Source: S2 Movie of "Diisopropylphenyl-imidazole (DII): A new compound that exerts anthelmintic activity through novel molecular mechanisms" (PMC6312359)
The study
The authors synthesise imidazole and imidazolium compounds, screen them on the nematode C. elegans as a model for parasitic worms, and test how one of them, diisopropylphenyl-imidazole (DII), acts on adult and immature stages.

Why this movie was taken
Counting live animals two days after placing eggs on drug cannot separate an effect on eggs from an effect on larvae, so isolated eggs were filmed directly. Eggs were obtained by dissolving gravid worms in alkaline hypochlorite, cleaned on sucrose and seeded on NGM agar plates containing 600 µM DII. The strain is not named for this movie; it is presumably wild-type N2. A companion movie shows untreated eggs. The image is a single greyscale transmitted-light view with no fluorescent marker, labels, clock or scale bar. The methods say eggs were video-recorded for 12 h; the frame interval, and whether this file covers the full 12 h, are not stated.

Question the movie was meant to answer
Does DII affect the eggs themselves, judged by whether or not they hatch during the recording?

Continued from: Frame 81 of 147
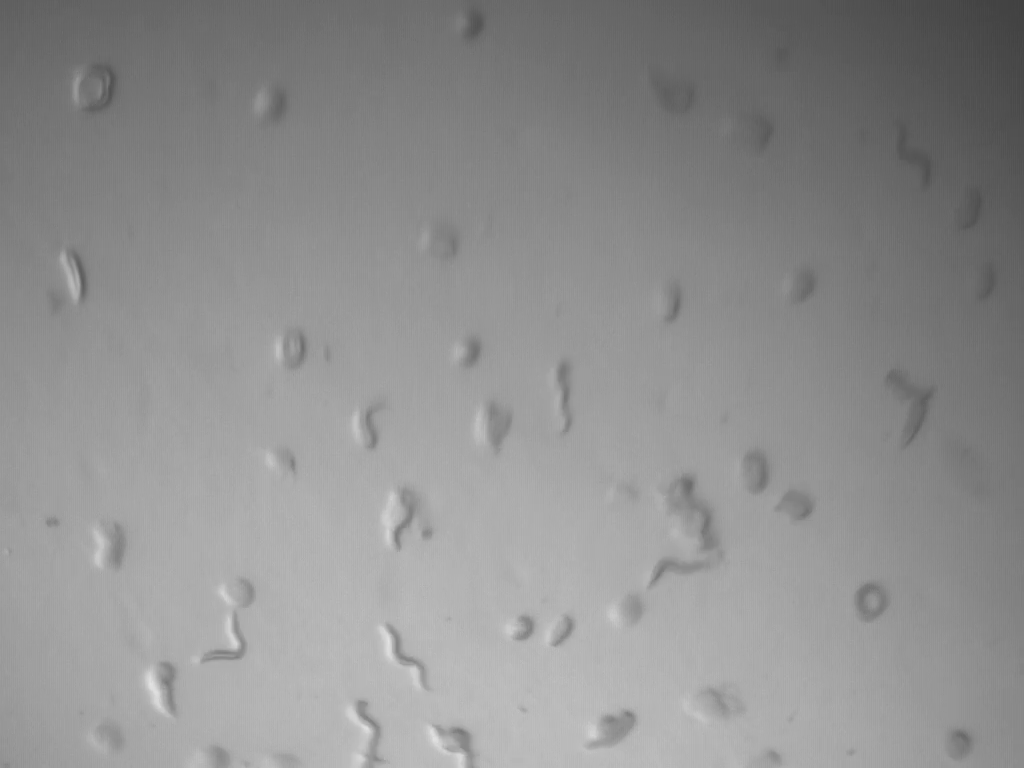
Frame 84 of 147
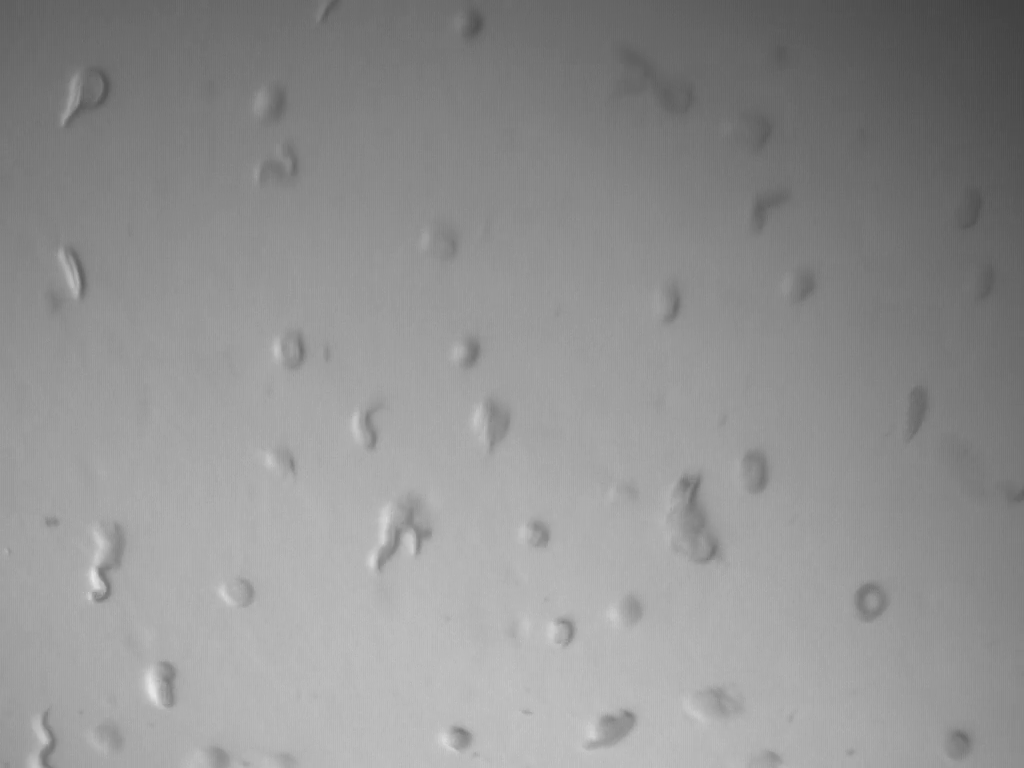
The larvae keep coiling, unfolding and departing on the DII agar, so their motor circuits still drive deep bends as well as travelling waves. At the egg site on the lower left side, a visitor briefly forms a tight ring and then opens into a hook, showing that a coiled larva can mimic a shell. The unchanging ring at lower right is therefore still ambiguous, although its stillness fits an emptied shell better than an active coil.

In the lower-centre pair, one compact body disappears in a single step, leaving only a faint trace, while larvae pass nearby and a compact body appears farther up. Hatching, carrying or a larva uncoiling could each explain this. Its partner changes from a tilted, pointed form to a round one, so it probably includes a larva.

At the far right, a visitor leaves the narrow body in place. Only a few single eggs keep their compact look; most other egg sites hold paler outlines that may be emptied shells. Delay or arrest is unresolved only for the few.

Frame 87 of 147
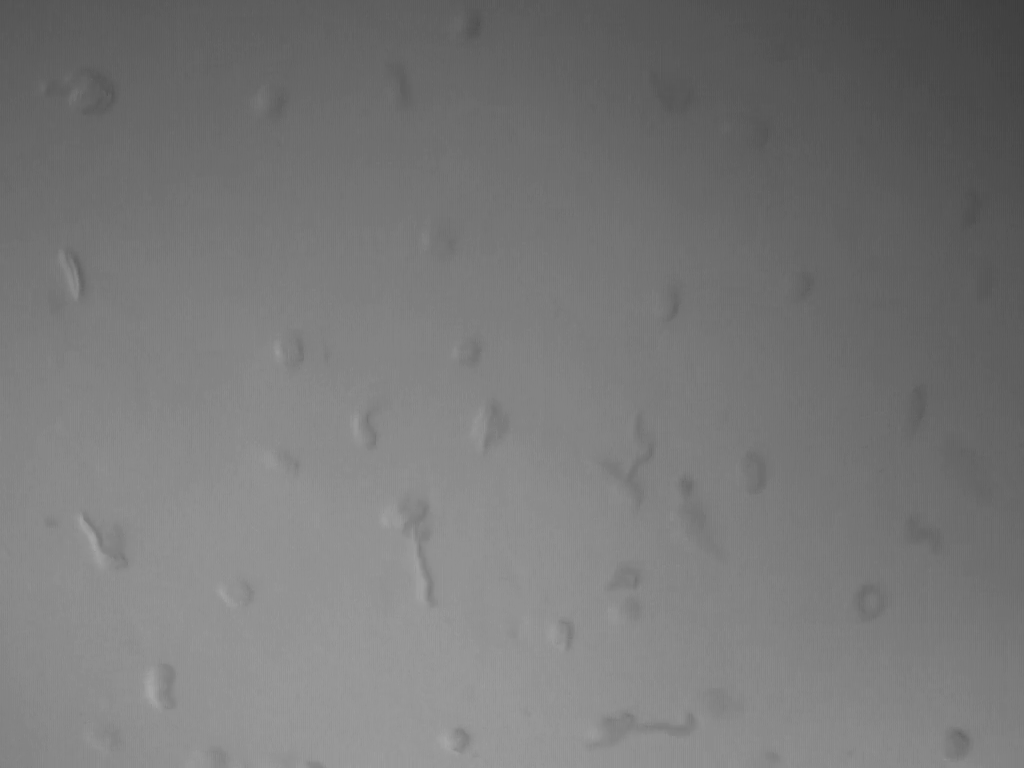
Larvae on the DII agar keep breaking up their gatherings and forming new ones, with deep bends and travelling waves. Right of centre, the broad clump loses its coiled end, a larva stretches from the other end, and a narrow tapered body remains, so the clump was largely visiting larvae. Beside it, wavy larvae cross open agar, and two bodies now meet in a Y.

The compact body that had recently appeared in the lower centre unfolds into a short, bent form and leaves bare agar. A coiled larva pausing there explains both its arrival and departure better than a hatching, though an egg carried there and then hatched or moved on remains possible. A larva also leaves the upper-left egg site as a smooth ring, which later becomes rippled again, probably with another visitor.

The lower-right ring and the far-left and far-right narrow bodies stay put. Dimmer illumination makes every outline fainter now, but most egg sites had already become pale and clear-centred in brighter frames, as emptied shells would. Only about three single eggs were still compact, so delay or arrest is unresolved for very few.

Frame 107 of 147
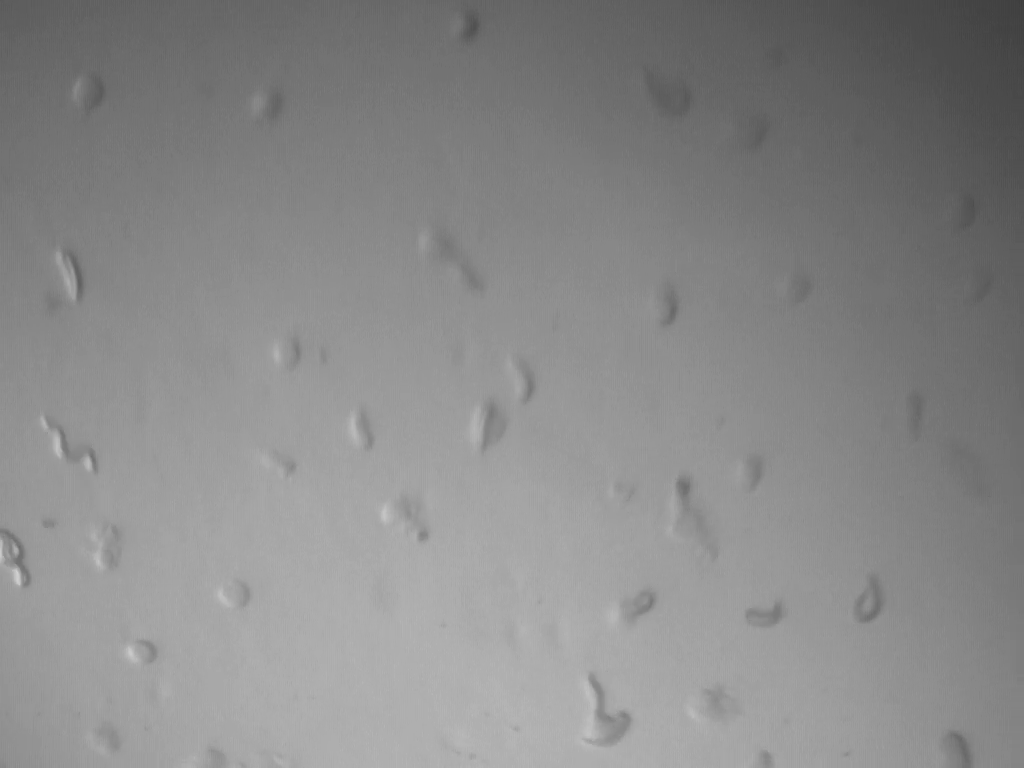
Nearly all embryos have now left the compact egg state on DII agar. Two more compact eggs are lost, one at the near edge and one near the middle, the latter first worked on and displaced by larvae. Only one single egg, at the far edge near the top centre, clearly keeps its original dense look. Most other sites hold pale, clear-centred outlines, best read as emptied shells, perhaps under water. The upper-left site, once a pair, is now one smooth, clear dome, and a similar clear outline is freed at lower left, close to where larvae had earlier carried it off.

The free population looks mixed. Larvae keep forming waves and sharp bends in open agar, while the lower-right ring is visited, opens into a teardrop loop and then holds that shape, so it is probably a looped larva. The body displaced from the middle egg has become a pale crescent, either a folded larva or a collapsed shell, and a slender body trails motionless from the outline near the upper centre. Resting, capillary trapping or drug-induced weakness could explain the fixed postures; earlier quiet larvae that later moved argue against assuming paralysis.

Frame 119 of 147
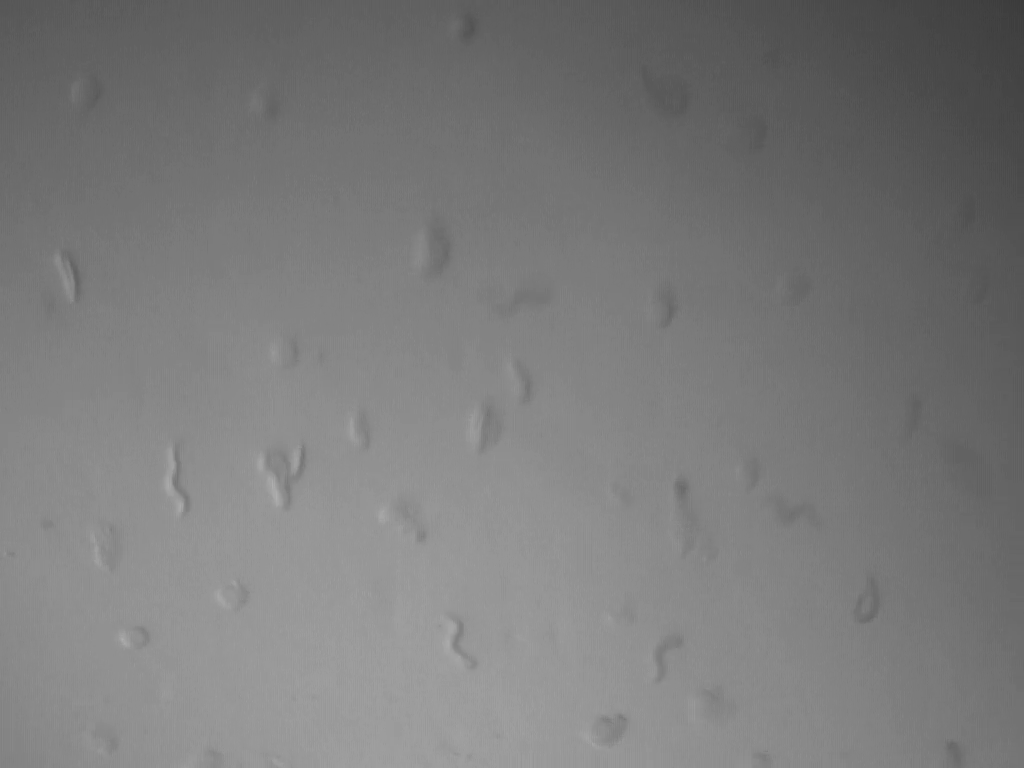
Hatching shows no clear progress over this interval, and little remains to hatch: one compact egg persists at the far edge, and the other egg sites hold pale outlines, folded bodies or bare agar. Free larvae keep crossing the DII agar in regular waves and deep bends, so their motor circuits still work. The slender body that had trailed motionless near the upper centre has left, exposing a pale outline; larvae then converge there, and one or more now make it broad. That stillness was therefore probably a pause rather than lasting paralysis.

The teardrop-shaped larva at lower right has not changed posture, even as another passes close by, and the crescent above centre is equally fixed. Trapping, weakness or death now seems likelier than a brief rest for the looped animal, but active neighbours argue against a uniform drug effect.

At lower left, a larva works against a small clear-centred outline, which ends up slightly displaced, again suggesting sticking through a shared water film. Left of centre, larvae join the pale body and the site becomes branched, so a fresh exit cannot be inferred. Delay or arrest could be argued only for the single compact egg.

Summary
*C. elegans* embryos develop within a resistant shell on maternal yolk, then leave it as motile L1 larvae. On 600 µM DII, frame 1 shows several dozen compact eggs. A larva is free by frames 2–3, and others bend, crawl and curl around eggs by frames 8–10; some had probably hatched before filming. Sustained hatching runs from about frame 27. At three left-hand sites larvae unfold where eggs lay (frames 34–41), leaving bare agar. Of about 29 single eggs that can be followed, nearly all are compact at frame 26, roughly 13 at frame 54, nine at 71, five at 81 and one from 105 on. That last egg distorts from about frame 124 and is gone by 135, though larvae crowd the site. Many sites keep a pale, clear-centred outline, probably an emptied shell. Larvae still crawl in the last frames. With no clock, only frame numbers can be given.

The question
DII does not prevent hatching. Almost every trackable egg loses its compact form during the recording and motile larvae appear. Individual exits are often ambiguous because larvae coil around eggs and move them, but that poorly explains so widespread a loss. In the companion untreated movie, larvae appear from about frames 58–62 and eggs likewise vanish or leave pale outlines. DII eggs are therefore not later in frames than untreated ones, but starting ages and frame intervals are unknown, so a modest delay cannot be excluded. Arrest of a large fraction is unlikely; a few pale or clumped sites cannot be scored.

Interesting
First, larvae keep crawling at 600 µM DII, yet the far-left narrow body (frames 46–147, with only a small shift) and the teardrop loop (frames 94–147) stay fixed. A tailed, looped body also stays fixed without drug (frames 122–142 of the companion movie), so the posture alone does not show a drug effect; weakness, death or trapping could explain it. Gentle prodding, a viability dye and vehicle controls, timed from each hatching, would test this.

Second, larvae repeatedly gather at eggs and shells, and some end up displaced; near the lower left one clear outline was carried to a neighbouring egg (frames 70–71) and later freed. Capillary water films probably do this, with touch-guided behaviour possible. Gathering also occurs untreated. Drier agar, egg-sized beads and touch-defective mutants would separate the causes.

Third, hatching is staggered over more than half the recording. Mixed starting ages are the simplest explanation; uneven drug entry is possible but unsupported, since the inner barrier of the shell keeps out most small molecules (PMC5603424). Age-matched embryos, and permeable-shell embryos with and without DII, would show whether DII is harmless to embryos or simply cannot reach them.

